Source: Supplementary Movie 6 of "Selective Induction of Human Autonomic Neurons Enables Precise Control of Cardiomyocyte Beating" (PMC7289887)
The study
The authors derive sympathetic-like and parasympathetic-like neurons from human pluripotent stem cells, grow them together with human iPSC-derived cardiomyocytes (iCell), and test whether stimulating the neurons affects the heart cells.

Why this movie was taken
It belongs to the optogenetic test. The sympathetic-like neurons carry channelrhodopsin-2 (ChR2-EYFP, lentivirus, Synapsin-1 promoter), which lets blue light activate them; the cardiomyocytes beat spontaneously. According to the methods, phase-contrast movies of such co-cultures were recorded before and after 20 s of continuous blue light, and contraction was measured from the movies with MUSCLEMOTION. The view is a single phase-contrast field with no fluorescent marker to read. The first and last frames carry no label, clock or scale bar; magnification, real frame interval and where the illumination falls in the file are not stated. The paper does not say which structures in this field are neurons and which are cardiomyocytes.

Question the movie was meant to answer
Does the beating of the co-cultured cardiomyocytes differ before and after blue-light stimulation of the neurons, and if so, how?

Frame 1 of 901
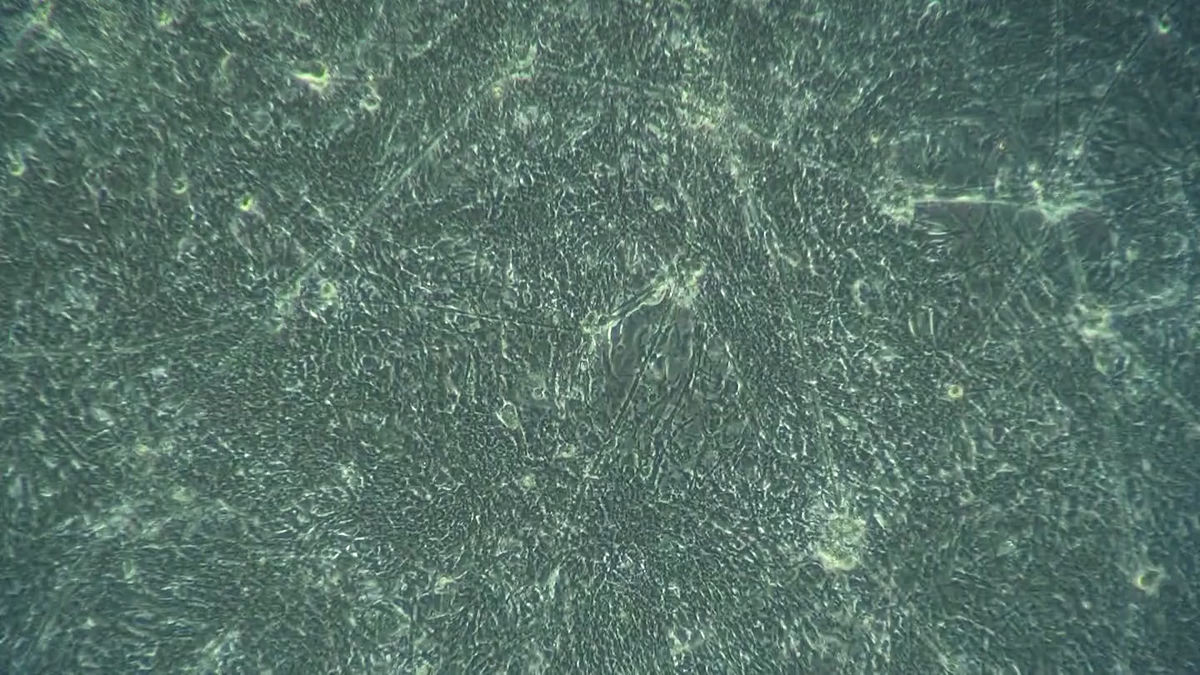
The culture joins two cell types into a minimal sympathetic circuit on heart muscle. In iPSC-derived cardiomyocytes, spontaneous depolarisation opens calcium channels, calcium released from the sarcoplasmic reticulum drives the myofilaments, and gap junctions spread each beat through the sheet. Sympathetic neurons normally release noradrenaline, which acts through β-adrenergic receptors, cAMP and PKA to quicken pacemaking and to strengthen and shorten contraction. Here blue light should open channelrhodopsin-2, depolarise the neurons and trigger that release, so the test is whether beating changes afterwards, in rate, strength or both. Transmitter could act at close contacts or by diffusing through the medium, and phase contrast cannot tell these apart.

The cells form a dense, nearly confluent layer, which would let contraction spread from cell to cell. Small phase-bright clusters sit on it, several joined by long, straight, taut-looking strands; these are probably neuronal clumps with bundled neurites, though stromal cells or strands pulled tight by the contracting sheet could look similar. Scattered round, bright bodies may be loosely attached or dying cells. One still frame cannot show whether the muscle is relaxed or contracted, nor whether the neurons are firing, so the baseline rhythm must come from the coming frames.

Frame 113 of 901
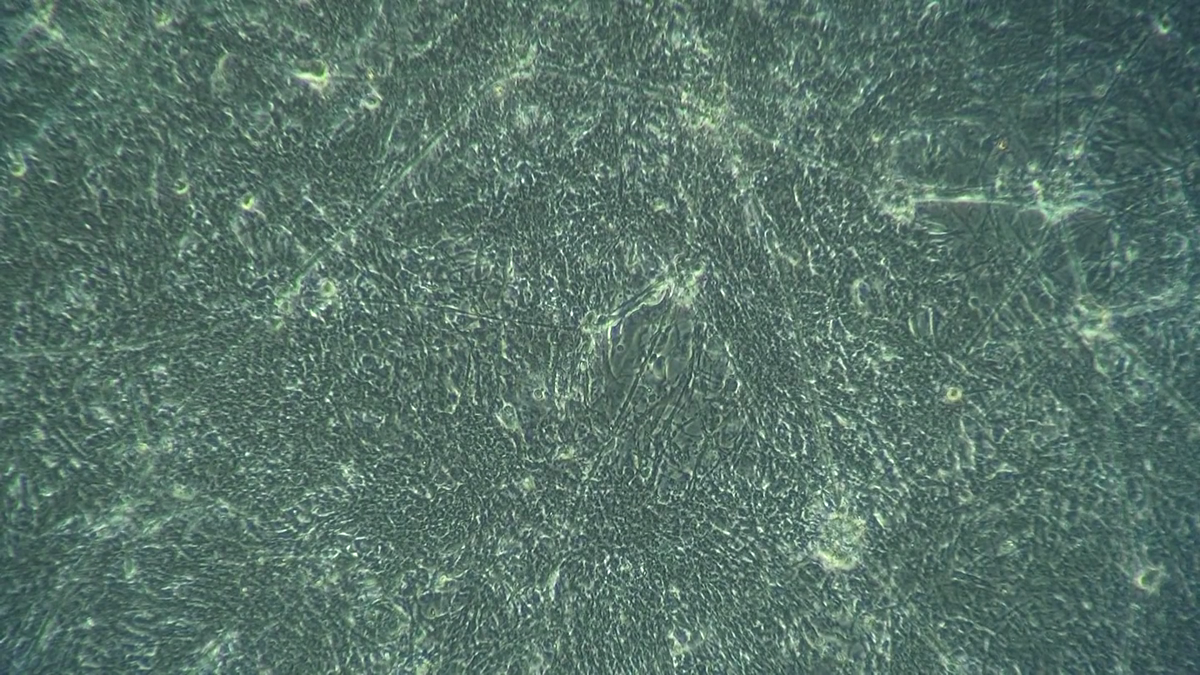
The heart-cell layer beats spontaneously and regularly: three full contractions peak near frames 13, 45 and 81, and a fourth is under way at frame 113. Each starts 33 to 34 frames after the one before, so a steady pacemaker, in this field or beyond it, sets the rhythm. All parts of the field move in the same beat, as expected if gap junctions carry excitation through a coupled sheet.

The visible shortening is small, typically under a thousandth of the field's width and at most about three times that, probably because the cells are anchored to the dish and to one another. Each twitch lasts about six frames at half height, then the cells relengthen to the same layout, as calcium is presumably pumped back into the sarcoplasmic reticulum. The round body right of the central clump and the rounded cells to its lower left ride on the moving sheet, the left-hand clump moves less, and the central clump hardly at all.

Nothing marks blue-light onset, so the neurons' activity remains unknown.

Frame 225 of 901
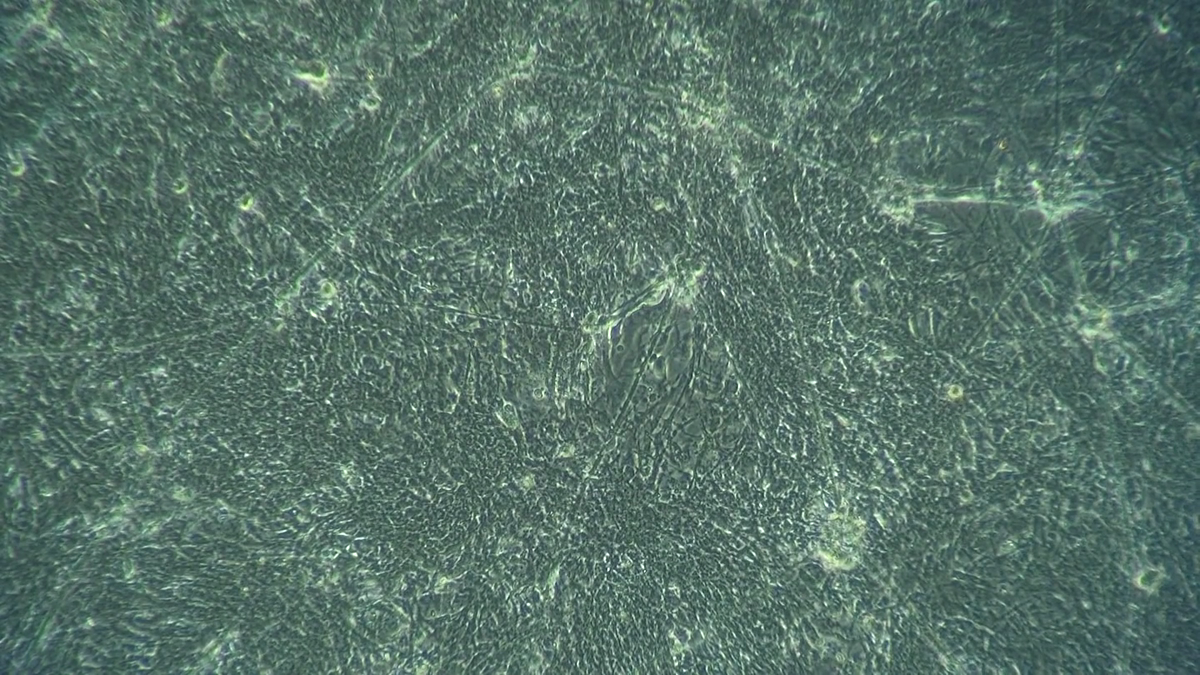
The heart cells keep the same rhythm: the contraction under way at frame 113 peaks at 115, and further beats follow near frames 149, 183 and 215, with intervals of 32 to 34 frames. At an ordinary 30 frames per second that would be just over one second per beat, within the usual range for iPSC-derived cardiomyocytes, but the true frame interval is not stated. The distance the cells travel stays within a few percent from beat to beat, so pacemaking and calcium cycling look stable.

The layer is a mechanical mosaic. Some patches draw together in each beat while others, including the elongated cells beneath the central clump, are stretched by roughly 1% along their length. Those elongated cells therefore probably contract weakly or not at all and are pulled by stronger muscle beyond them; they may be stromal or glial cells, though late or weak cardiomyocytes would do the same. Between beats the sheet returns to its resting layout, so no lasting tension builds up. The neurons' activity is still not reported.

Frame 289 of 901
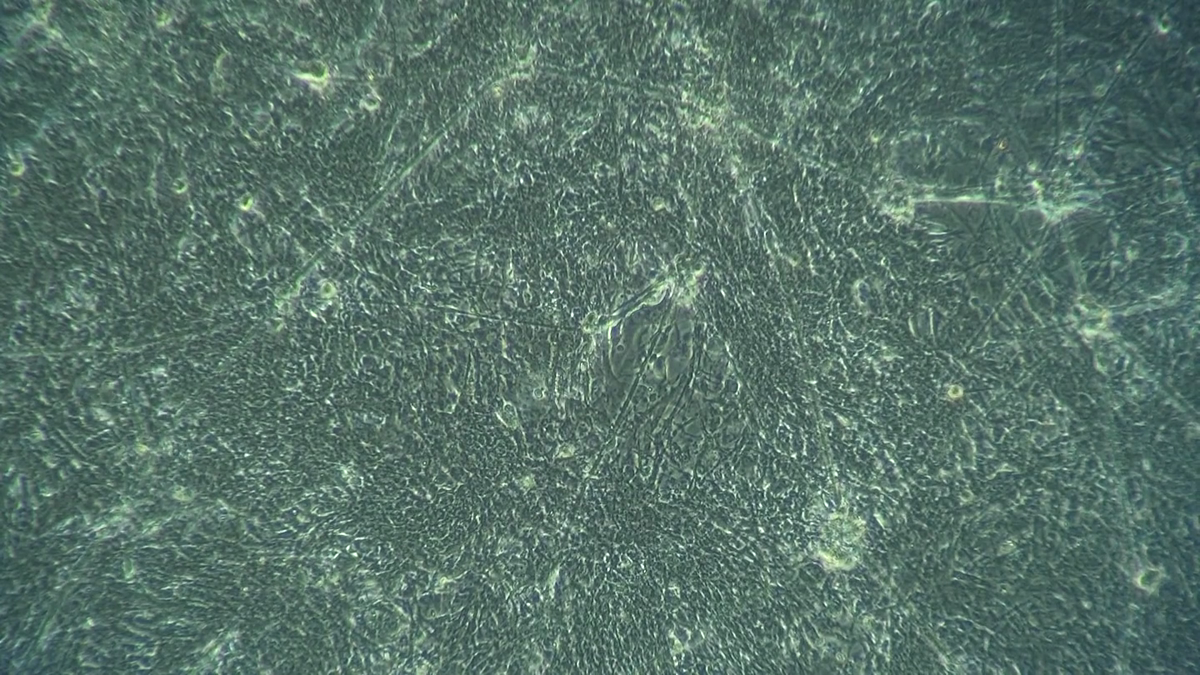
The heart cells beat twice more, peaking near frames 249 and 283, and have just relengthened by frame 289. Nine beats have now passed, with a mean interval of 33.8 frames and a spread of less than one frame. Such regularity suggests that one pacemaker region captures the whole sheet, since several competing sites would make the intervals and the direction of pull vary.

Movement reaches half its height slightly earlier around and below the small round body right of the central clump, and one to two frames later in the layer beyond the paired right-hand clumps. This repeats from beat to beat and hints at the direction of conduction, though stiff patches pulled late by their neighbours could look similar.

The central clump stays nearly still while muscle around it moves, either because it is firmly anchored or because opposing pulls balance there. Nothing here shows whether the neurons are firing, so I read this rhythm as the muscle's own, with any tonic sympathetic input unknown.

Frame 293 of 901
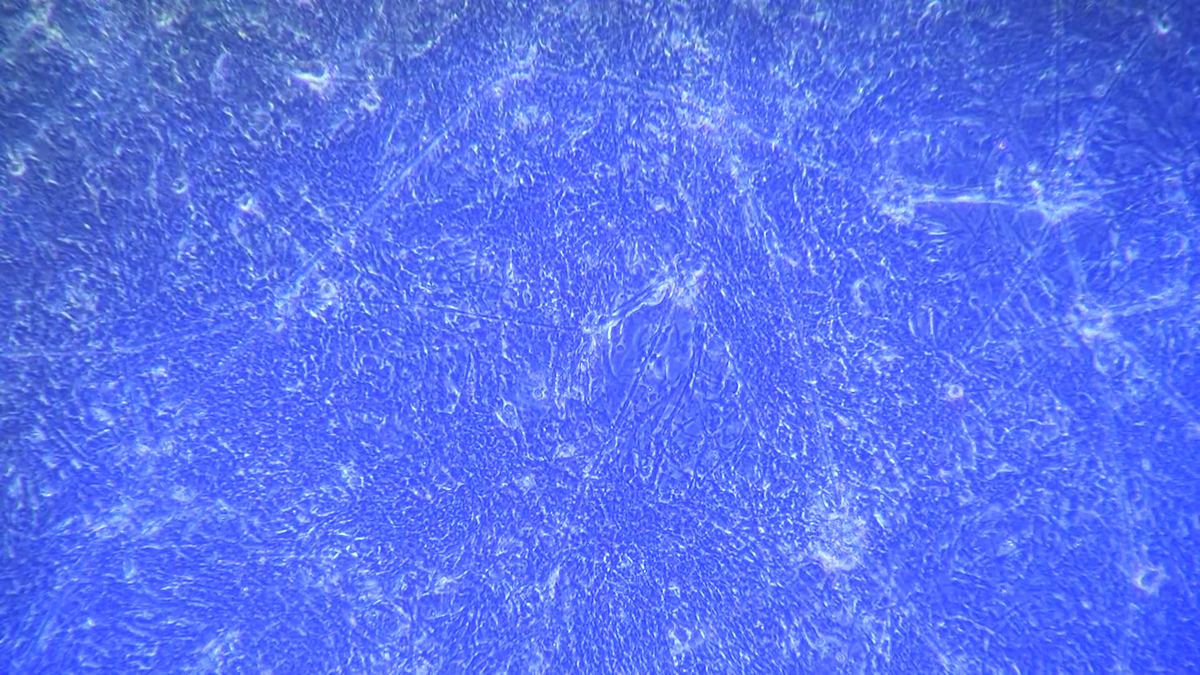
The neurons now receive their stimulus: blue light floods the culture between frames 291 and 292 and stays on in 293, reaching almost the whole field but more weakly toward one corner. In neurons carrying channelrhodopsin-2, the channel opens within milliseconds, letting in cations and probably triggering action potentials, though nothing here reports firing. The Synapsin-1 promoter should largely restrict the channel to neurons, so the heart cells should respond mainly through released transmitter.

The light arrives while the muscle is at rest, about nine frames after the peak of the last beat. The sheet does not shorten at the switch itself; the changed brightness is the light, not the cells. At the baseline rhythm the next contraction would begin near frame 314, so an earlier beat would be the first sign of an effect. β-adrenergic signalling through cAMP and PKA typically takes seconds to alter beating, whereas direct depolarisation of the muscle would be faster. Heating or direct light effects would need a control without channelrhodopsin.

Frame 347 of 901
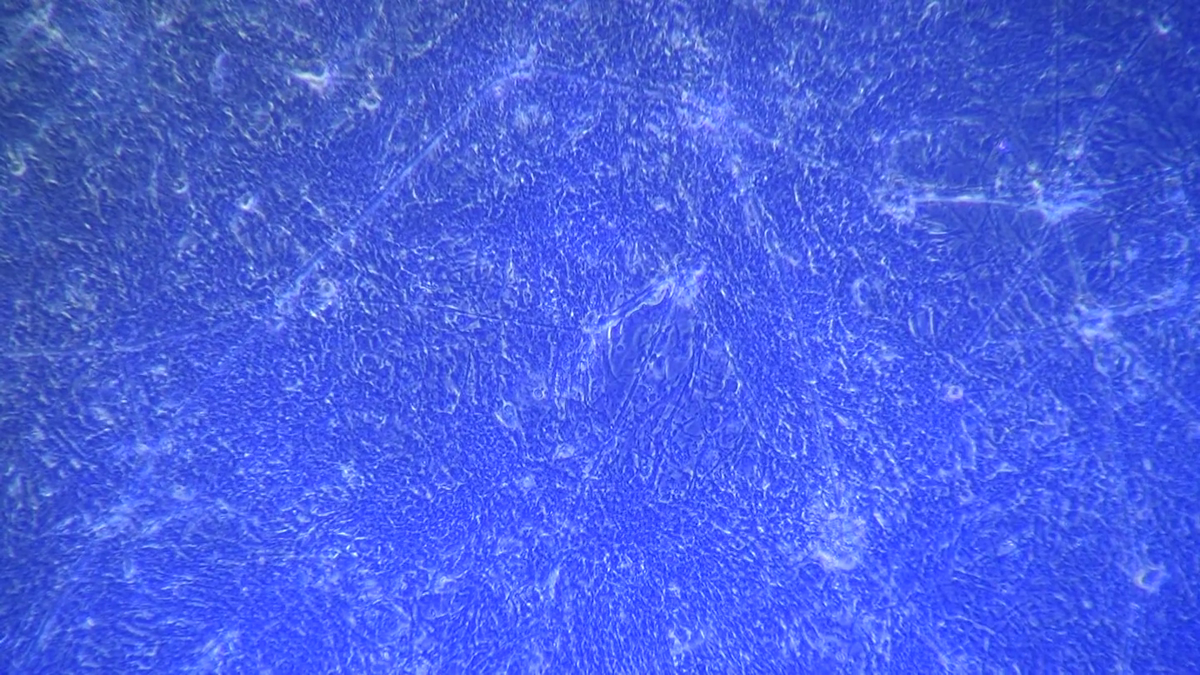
The heart cells speed up almost at once under the light. The first beat starts about six frames after switch-on and 18 frames after the previous beat, roughly half the resting interval, and peaks at frame 301. Two more follow at 323 and 343, at intervals of about 21 to 22 frames, so the rate is about 1.6 times baseline. The sheet moves nearly as far as before, so the change is in rate, with no visible gain in strength.

A pacemaker that is pushed to threshold sooner would give this result. Noradrenaline from channelrhodopsin-driven neurons is the intended cause, and optogenetic sympathetic stimulation of mouse hearts is reported to raise the rate immediately (PMC7363704). Even so, a beat within about half a second is early for cAMP and PKA. Channelrhodopsin in cells electrically coupled to the muscle, or light or heat acting on the cardiomyocytes, could act this fast. The movie cannot separate these.

The late dimming affects the transmitted image too, so it is probably camera exposure and not a weaker stimulus.

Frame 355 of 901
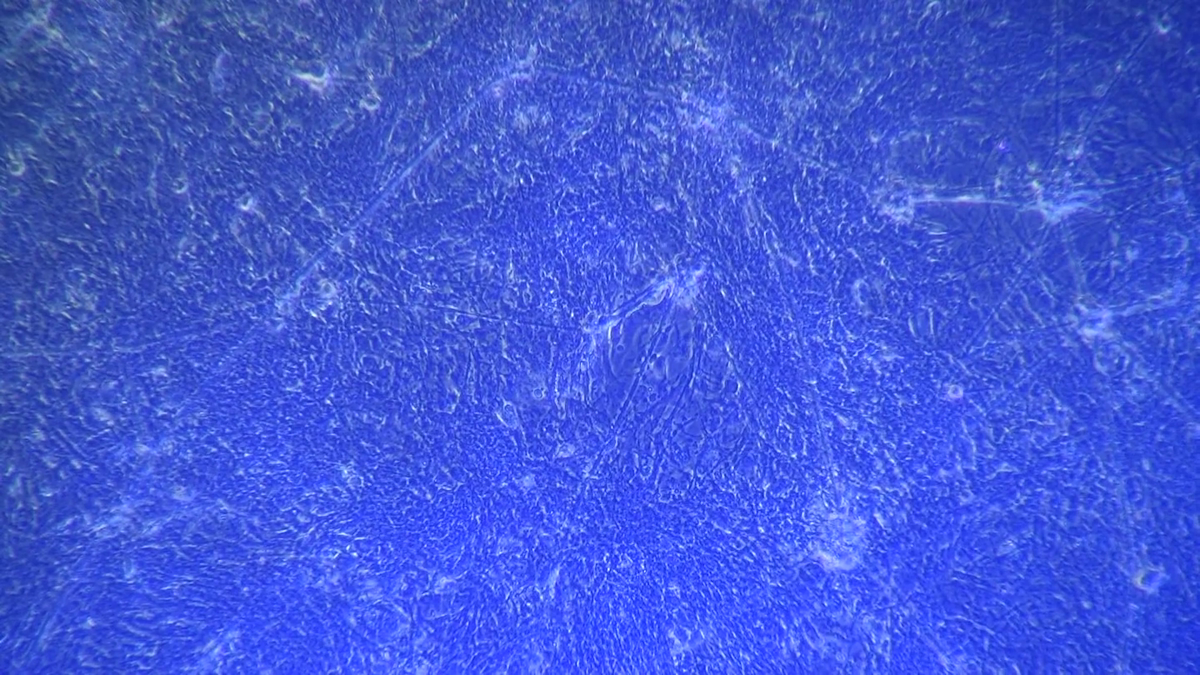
The heart cells complete the relaxation of the beat that peaked at frame 343 and then rest. At frame 347 the sheet is about half relengthened; by about 351 it is back near its resting layout, and it stays there to 355. This quiet moment is therefore the pause between two light-driven beats, with calcium already cleared enough for the myofilaments to let go. Full relengthening matters at this faster rate: had calcium clearance not kept up, successive beats would fuse and the layer would stay partly shortened, and it does not.

Blue light still covers the culture, so channelrhodopsin-2 should still be depolarising the neurons, though nothing reports their firing. The fade continues in the transmitted image as well as in the stimulus light, so the camera's exposure is the likeliest cause and the drive to the neurons has probably not weakened.

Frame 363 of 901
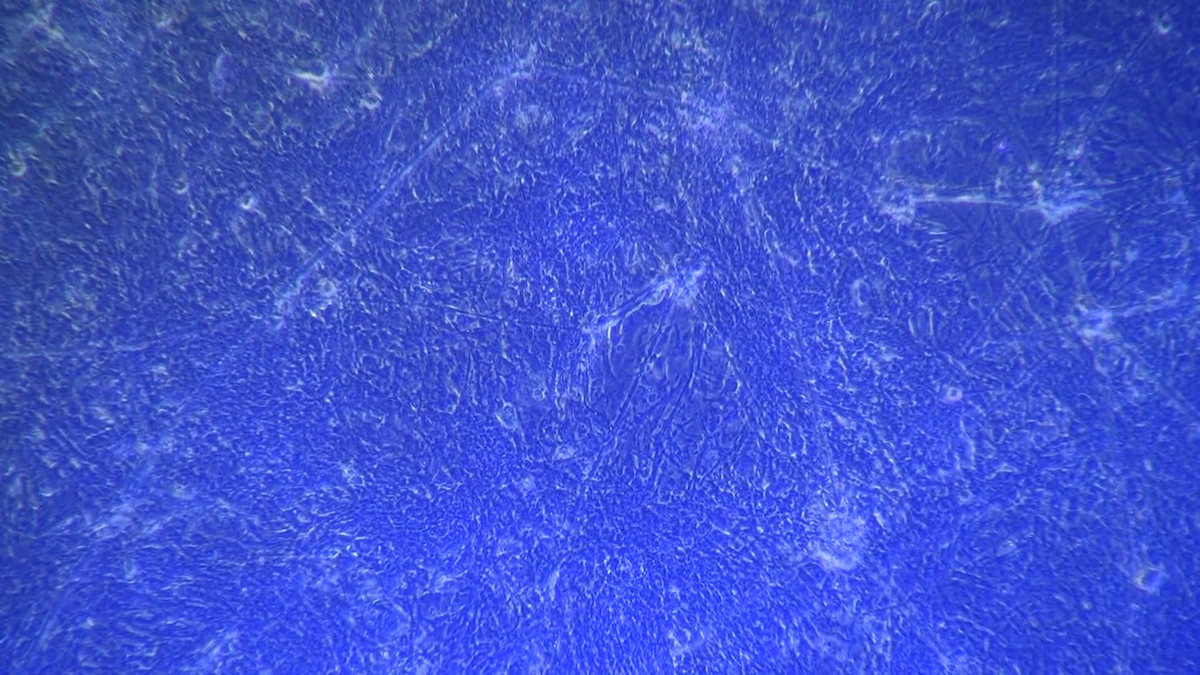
The heart cells start another contraction at the end of this stretch: they rest to about frame 359, shorten rapidly, and are close to peak shortening at 363. This beat begins about 21 frames after the previous one, so the fast rhythm set up at light onset holds. The small round body to the right of the central clump is displaced because the muscle beneath it is shortening, and so are the rounded cells to the clump's lower left and the sheet around them; the central clump itself hardly moves.

The upstroke takes only a few frames, as expected when calcium entry triggers release from the sarcoplasmic reticulum almost together in coupled cells. The size and pattern of pull match the baseline beats, so the same muscle is contracting, only sooner. Blue light is on, but whether the neurons' transmitter or another action of light brings the pacemaker to threshold early cannot be told from contraction alone.

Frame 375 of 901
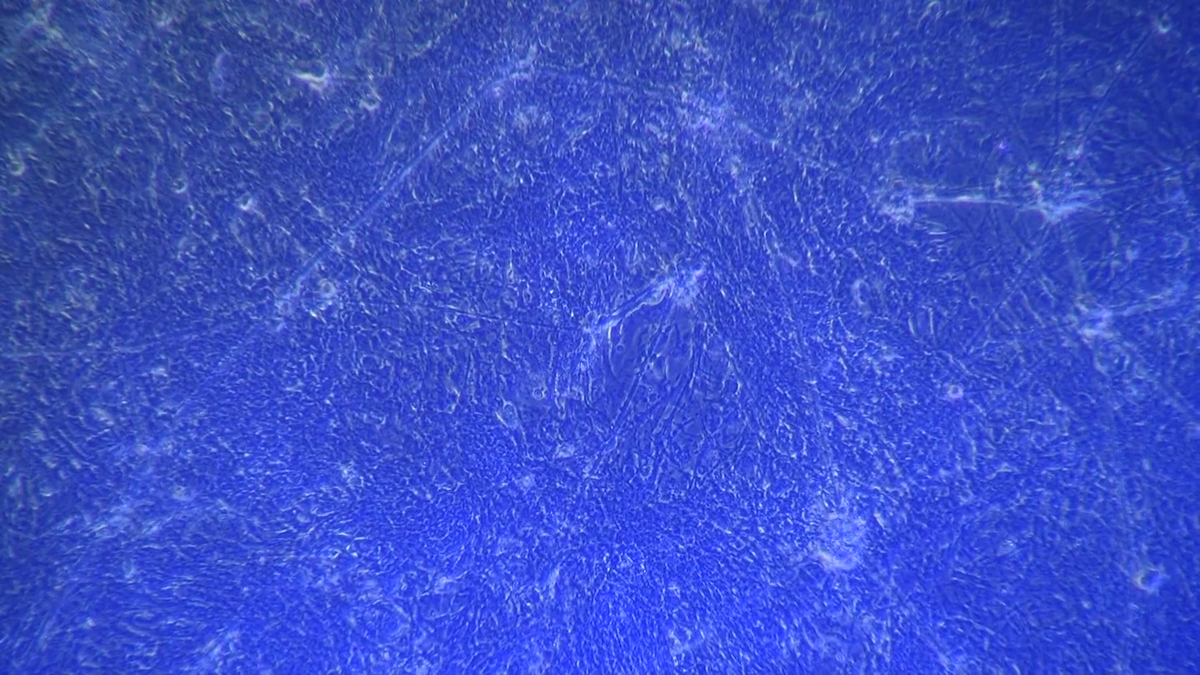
The heart-cell layer completes a clear beat here. Shortening peaks near frame 365, is half gone by 368, and the sheet is close to its resting layout from about 371 to 375. The small round body right of the central clump makes the same out-and-back movement, carried by the muscle, so it is not merely rocking in the medium. The other tracked cells move with it, each in its own direction toward a contracting patch, which argues against movement of the whole dish.

The twitch lasts about six frames at half height, about as long as at baseline, so the faster rhythm comes mainly from a shorter rest between beats. That points to earlier pacemaker firing. Sympathetic signalling could do this through the pacemaker and calcium currents, as could any steady depolarising current. Blue light is still on, so channelrhodopsin-2 should still be depolarising the neurons, but nothing reports their firing or release.

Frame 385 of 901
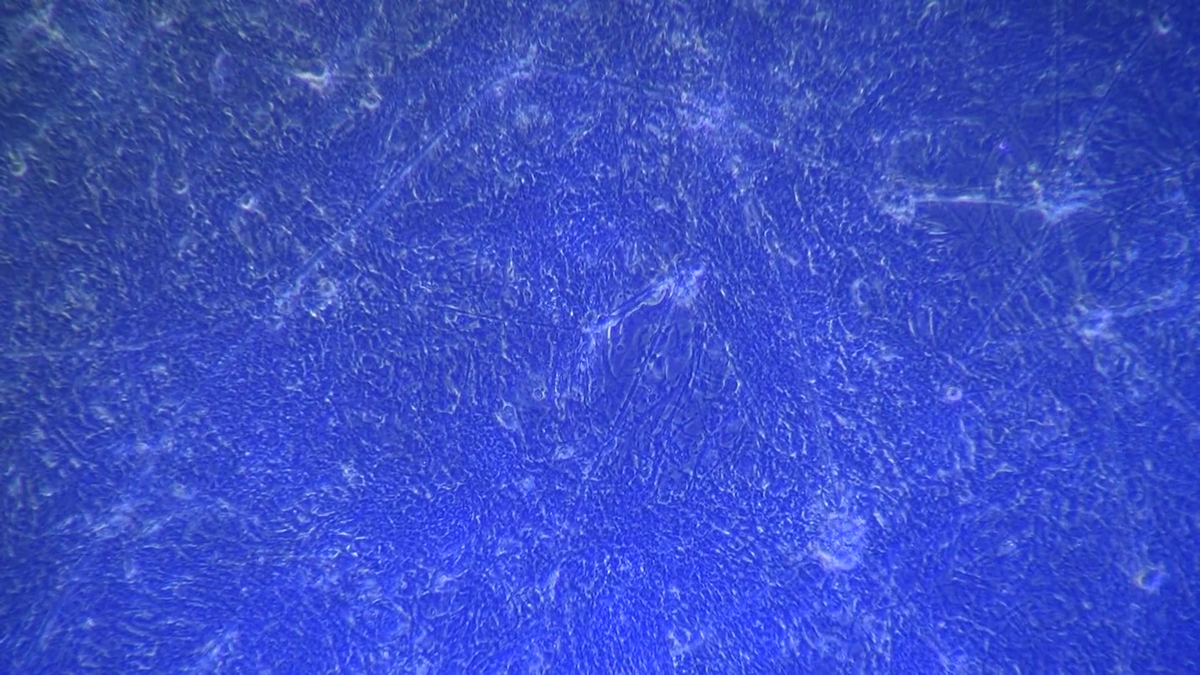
The heart cells rest until about frame 381, then contract again and are at peak shortening in frame 385, about 21 frames after the previous beat began. The small round body right of the central clump and the rounded cell to the clump's lower left are carried along, and the left-hand clump and its long strand also move, though less. Different sites move in different directions at once, so this is muscle shortening and not movement of the dish.

The rate is still about 1.6 times baseline after some 90 frames of light, with no missed or extra beats. A steady increase like this suggests that one pacemaker still commands the sheet and is simply firing sooner. The size of movement is no greater than at baseline, so any sympathetic strengthening of contraction is absent or too small to see. Blue light remains on, but neither neuronal firing nor transmitter is reported here.

